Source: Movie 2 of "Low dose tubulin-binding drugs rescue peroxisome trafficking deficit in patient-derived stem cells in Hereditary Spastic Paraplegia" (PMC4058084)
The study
The authors grow olfactory neurosphere-derived (ONS) cells from nasal biopsies of healthy controls and of patients with Hereditary Spastic Paraplegia who carry mutations in SPAST, the gene for the microtubule-severing protein spastin. They measure acetylated α-tubulin in fixed cells, track peroxisomes in living cells, and test tubulin-binding drugs.

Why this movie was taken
It is the representative patient-derived cell (label "Patient"); a companion movie shows a control-derived cell. The caption mentions no drug treatment. Peroxisomes are labelled with Peroxisome-GFP (CellLight BacMam 2.0) and appear as green dots; no other structure is labelled. Cells sit on poly-L-lysine-coated glass and are imaged by widefield fluorescence with an oil objective (630× total). Single panel. Stacks were taken every 2 s for 2 min; for analysis they were collapsed to a 2D maximum-brightness image. The printed clock runs from 0 to about 2 min. Scale bar 10 µm. Movie compression severely reduces image quality, and some file frames are repeats.

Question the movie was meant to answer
How do individual peroxisomes in a patient-derived cell behave over two minutes, and do they all behave alike?

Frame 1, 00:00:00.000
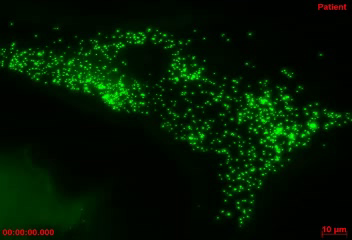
This patient-derived ONS cell carries a large, dispersed population of peroxisomes, small organelles that break down very-long-chain fatty acids and handle hydrogen peroxide. Peroxisome-GFP is a reporter targeted to the peroxisome lumen, so the many sharp puncta indicate that the organelles are importing protein. In other mammalian cells, most peroxisomes jiggle in place, held by the crowded cytoplasm and by contacts such as those with the ER, while a minority make fast runs along microtubules, driven by kinesin and dynein. Spastin cuts microtubules, so a SPAST mutation could alter the number, stability or acetylation of these tracks, and with them how often or how fast peroxisomes travel. The tracks and motors are unlabelled here and must be inferred from movement.

At time zero, peroxisomes already occupy the whole cell, from the region around a peroxisome-poor oval, probably the nucleus, out into the tapering extensions. They are crowded beside the nucleus and in patches of the broad lobe, where the brightest blobs are probably several overlapping organelles in the collapsed stack. Distribution to the periphery has therefore not failed outright. A single frame cannot separate tethered, jiggling and transported organelles; sparse regions and tips should show individual runs best.

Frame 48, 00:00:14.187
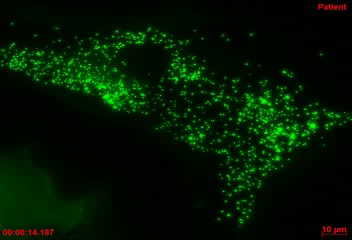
Over these 14 seconds, most peroxisomes hold their positions, as expected if the cytoplasm and tethers confine them. The crowd beside the nucleus and the clumps in the broad lobe keep nearly the same arrangement, with typical shifts of only about 0.2 µm. Because so many neighbours stay put, the few larger changes are unlikely to be cell or stage movement.

At the cell margin between the nucleus and the broad lobe, one or two peroxisomes appear 2–3 µm further out within the first 4–6 seconds, then stay near there. In the tapering tip, one peroxisome moves about 2 µm outward by 8 seconds and is back within a micrometre of its start by 12, while its neighbours stay. A dim organelle also emerges from the lobe's outer margin at about 10 seconds and lies some 4 µm nearer the side extension by 14. Short motor-driven runs, one perhaps reversing, are plausible, but a 2-second interval cannot link identities securely. In the small group above the lobe, neighbours draw together into a brighter spot; overlap is likelier than fusion, since mature mammalian peroxisomes are not known to fuse readily.

Behaviour already looks uneven, but this cell alone cannot show whether mutant SPAST reduces transport.

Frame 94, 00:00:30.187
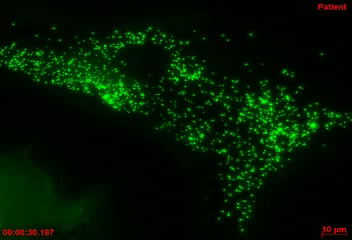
Most peroxisomes stay confined for another 16 seconds: the crowd beside the nucleus, the ring-like cluster in the broad lobe and the bright blob near its side extension all remain recognisable. Against this quiet majority, a bright peroxisome in the lobe's tapering tip leaves its neighbours and ends about 3 µm further out. It starts abruptly, covering about 1.6 µm between 20 and 22 seconds, then creeps outward. It passes a dim organelle that stays behind, so the whole tip is not simply extending. A brief motor-driven step followed by slow or hindered transport is plausible, though other cytoplasmic pulling is not excluded.

A clearer run occurs at the lobe's outer margin. One of two dim peroxisomes leaves its place after about 22 seconds and appears successively closer to the side extension, about 7 µm away by 28 seconds and nearly 9 µm by 30, while its neighbour stays put. If this is one peroxisome, its sustained speed of roughly 1 µm/s suggests motor transport, so directed movement persists in this cell.

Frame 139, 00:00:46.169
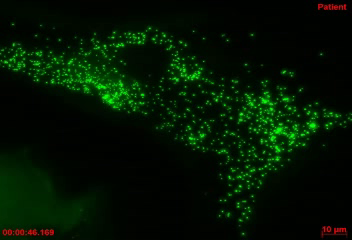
Motion in this cell now looks episodic as well as uneven: most peroxisomes stay confined while a few move and stop. The outermost peroxisome at the tapering tip advances another 1.5 µm or so, mostly within the first 8 seconds, then holds still until 46 seconds. Its neighbours barely shift, so the whole tip is not simply being stretched. Intermittent motor transport, or local extension carrying this one organelle, fits better than steady drift.

In the sparse margin above the left extension, a spot seems to resolve into two. A dimmer one stays, while the other appears about 2–3 µm away by 38 seconds and about 5 µm away by 46. If this is one organelle, it ran and paused while its immediate neighbour stayed put, so probably only one was engaged by motors on a track.

In the upper lobe, a bright blob loosens into a short row, supporting overlap of separate organelles. The perinuclear crowd and lobe clumps persist.

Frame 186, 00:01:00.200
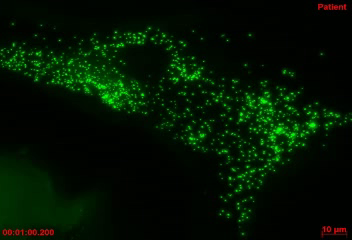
Some peroxisomes in this cell now travel back the way they came, as expected if organelles can use motors of opposite direction. A dim peroxisome emerges from the side extension at about 46 seconds and runs about 8 µm back along the lobe's outer margin by 54, at more than 1 µm/s, then stops close to where the earlier outward run began. It is probably the same organelle on the same track, although it was lost among neighbours in between. The probable runner above the left extension also turns back, moving nearly 3 µm toward the nucleus by 52 seconds before regaining its outer position by 60. A switch between kinesin and dynein would explain both, but motors are unseen, and a tethered recoil is possible for the shorter excursion.

Other earlier movers rest: the tip organelle stays where it stopped, which argues against steady outward growth of the tip carrying it. In the upper lobe, a few peroxisomes along the outer margin regroup into a loose row. An isolated peroxisome above the lobe edges about 1 µm toward the nuclear side, which could be confined jiggling. The perinuclear crowd and lobe clumps persist, keeping the overall distribution stable.

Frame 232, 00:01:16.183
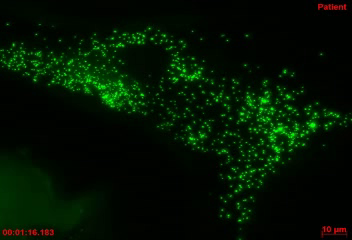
Paused peroxisomes in this cell can move again, so a stop is reversible. The dim organelle at the lobe's outer margin waits until about 01:08, then repeats its outward run, covering about 6–7 µm by 01:14 at roughly 1 µm/s and rejoining the side extension. Long, fast runs in both directions over one path, separated by pauses, fit motor transport along a persistent microtubule, though the track and its identity are inferred.

In the sparse margin above the left extension, a different peroxisome, the outermost and until now almost still, shifts about 2.7 µm away from the nucleus between 01:00 and 01:04, then stops. The earlier runner there largely holds until 01:12, so the two are not moving together as one sheet.

The tip organelle also resumes, moving a little over 2 µm outward in small steps after 01:04 and reaching the field edge by 01:14, while the group behind it barely shifts. Intermittent transport remains plausible, but local extension of a fine process is not excluded. The isolated peroxisome above the lobe moves about 2 µm toward the nuclear side after 01:12. Most peroxisomes, including the perinuclear crowd and lobe clumps, stay confined, so mobility is brief and individual rather than cell-wide.

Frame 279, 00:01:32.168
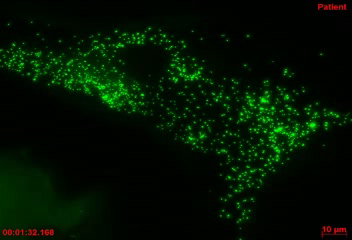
The probable runner in the sparse margin above the left extension has set off again. It was paused when the interval began and ends about 3–4 µm further from the nucleus, most of it covered between about 01:18 and 01:24. A companion ends 1–2 µm further the same way, while the outermost organelle there and spots closer to the cell body barely shift. The runner's repeated moves, with pauses and one earlier reversal, favour motor transport over random jiggling, though the track is unseen and identities are inferred.

Above the lobe, a faint peroxisome leaves its usual place beside a brighter neighbour after about 01:24 and moves roughly 5 µm away from the nuclear side by 01:32, at about 0.6 µm/s. Its neighbour stays, so this too looks like individual transport. The tip organelle stays visible at the field edge, so it has probably paused, although a small further advance would be hidden there.

In the upper lobe, neighbouring peroxisomes draw into a brighter spot and later partly loosen, consistent with overlap or brief contact. The perinuclear crowd and lobe clumps remain confined, so long displacements still belong to very few organelles.

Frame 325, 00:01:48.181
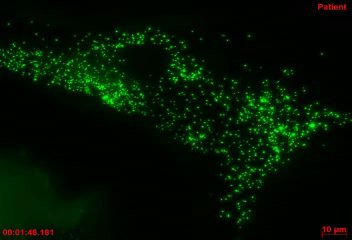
Directed movement now runs largely inward, as expected if peroxisomes in this cell can use motors of either direction. The faint peroxisome above the lobe holds its outer place until about 01:36, and at 01:38 a similar spot lies about 5 µm back, close to where its outward trip began. If it is the same organelle, it returned at more than 2 µm/s. One peroxisome also works loose from the small group above the lobe after about 01:38, then accelerates toward the broad lobe between 01:46 and 01:48, while the rest of the group stays.

At the base of the side extension, two peroxisomes that lay close together separate between about 01:34 and 01:40: one shifts roughly 2 µm toward the bright lobe blob while its partner stays. Selective engagement of one organelle by a motor would explain this, although release of a tether is possible.

The probable runner near the left extension makes no net progress. The tip organelle disappears between 01:36 and 01:40; it lay at the field edge, so it probably moved out of view rather than being degraded. The perinuclear crowd and lobe clumps remain confined.

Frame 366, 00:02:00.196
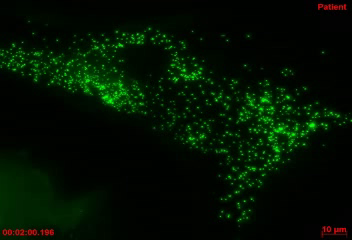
Transport persists to the end of the recording, again in very few organelles. The peroxisome that left the small group above the lobe covers about another 4 µm by 01:50 and merges with the lobe's edge, a run of about 2 µm/s toward the cell body; the rest of its group merely rearranges.

In the sparse margin above the left extension, the outermost peroxisome, the one that stepped just after 01:00, holds until about 01:54, shifts roughly 2 µm away from the nucleus by 01:56, then leaves the field by 01:58. A pause followed by a step of about 1 µm/s fits a motor re-engaging on a microtubule. Two or three neighbours creep about 1 µm the same way, so slow stretching or flow of this margin may contribute, but it would not readily explain the faster step.

The isolated peroxisome above the lobe moves less than 1 µm. The perinuclear crowd and lobe clumps stay confined, as they have for two minutes. Peroxisomes in this patient cell therefore do not behave alike: most are held locally, while a few travel intermittently, some outward, some inward. Mutant SPAST has not abolished movement; whether it reduces run frequency or speed requires comparison with control cells.

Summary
This patient-derived ONS cell holds hundreds of import-competent peroxisomes, spread from the nucleus into its extensions. Over two minutes most stay confined, probably by crowding and tethers such as ER contacts, so the perinuclear crowd and lobe clumps persist. A few move in steps or runs separated by pauses, as expected if motors intermittently engage microtubules. The clearest is a dim organelle at the lobe's outer margin: it runs nearly 9 µm to the side extension at about 1 µm/s (00:22–00:30), probably returns about 8 µm along the same path (00:46–00:54), and goes out again (01:08–01:14). In the sparse margin above the left extension, one runner leaves after 00:30, briefly reverses by 3 µm after 00:46, and ends roughly 10 µm from its start; a second organelle steps outward at 01:00–01:04 and 01:54–01:56. The tip organelle jumps at 00:20–00:22, then advances slowly with halts and leaves the field by 01:40. Tracks and motors are unlabelled, and identities across 2-s gaps are inferred. Slow shared shifts may also reflect stretching or cytoplasmic flow.

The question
Peroxisomes in this cell do not behave alike: about four in five of the roughly 300 that can be followed throughout end within a micrometre of their start, while a few travel several micrometres in bouts. That share favours slow organelles, which are easier to follow. The intervals 00:22–00:30, 00:46–00:54 and 01:08–01:14 show directed runs best, beside stable lobe clumps. The movie answers clearly that behaviour is mixed, but only partly how individuals behave, because crowding, projection and compression hide short or vertical runs. In the companion control cell long straight runs are far more numerous: over 14 seconds about 20% of bright puncta positions are vacated, against about 8% here. One cell of each kind cannot show that mutant SPAST is the cause. Related work on SPAST-mutant patient cells found fewer fast peroxisomes but unaltered saltatory bursts in axon-like processes (PMC4882512).

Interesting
First, several organelles reverse. The lobe-margin organelle shuttles along one path, and a faint one above the lobe goes about 5 µm out after 01:24 and back by 01:38. Opposing motors on a persistent microtubule would explain this. Confidence is moderate, because each is lost or jumps between some frames. Faster imaging with labelled microtubules would test it.

Second, peroxisomes in the broad lobe encircle a gap several micrometres wide, visible throughout. They may surround an unlabelled structure such as a vacuole or lipid droplet cluster. The gap's persistence is fairly certain, its cause is not. Lipid and lysosome dyes or electron microscopy would test it.

Third, a neighbouring cell at the lower left, if it is one, shows mostly diffuse signal with few puncta. Poor import or excess reporter could explain this, but so could defocus or autofluorescence. Confidence is low. Refocusing, an unlabelled control and PMP70 or catalase staining would distinguish them.

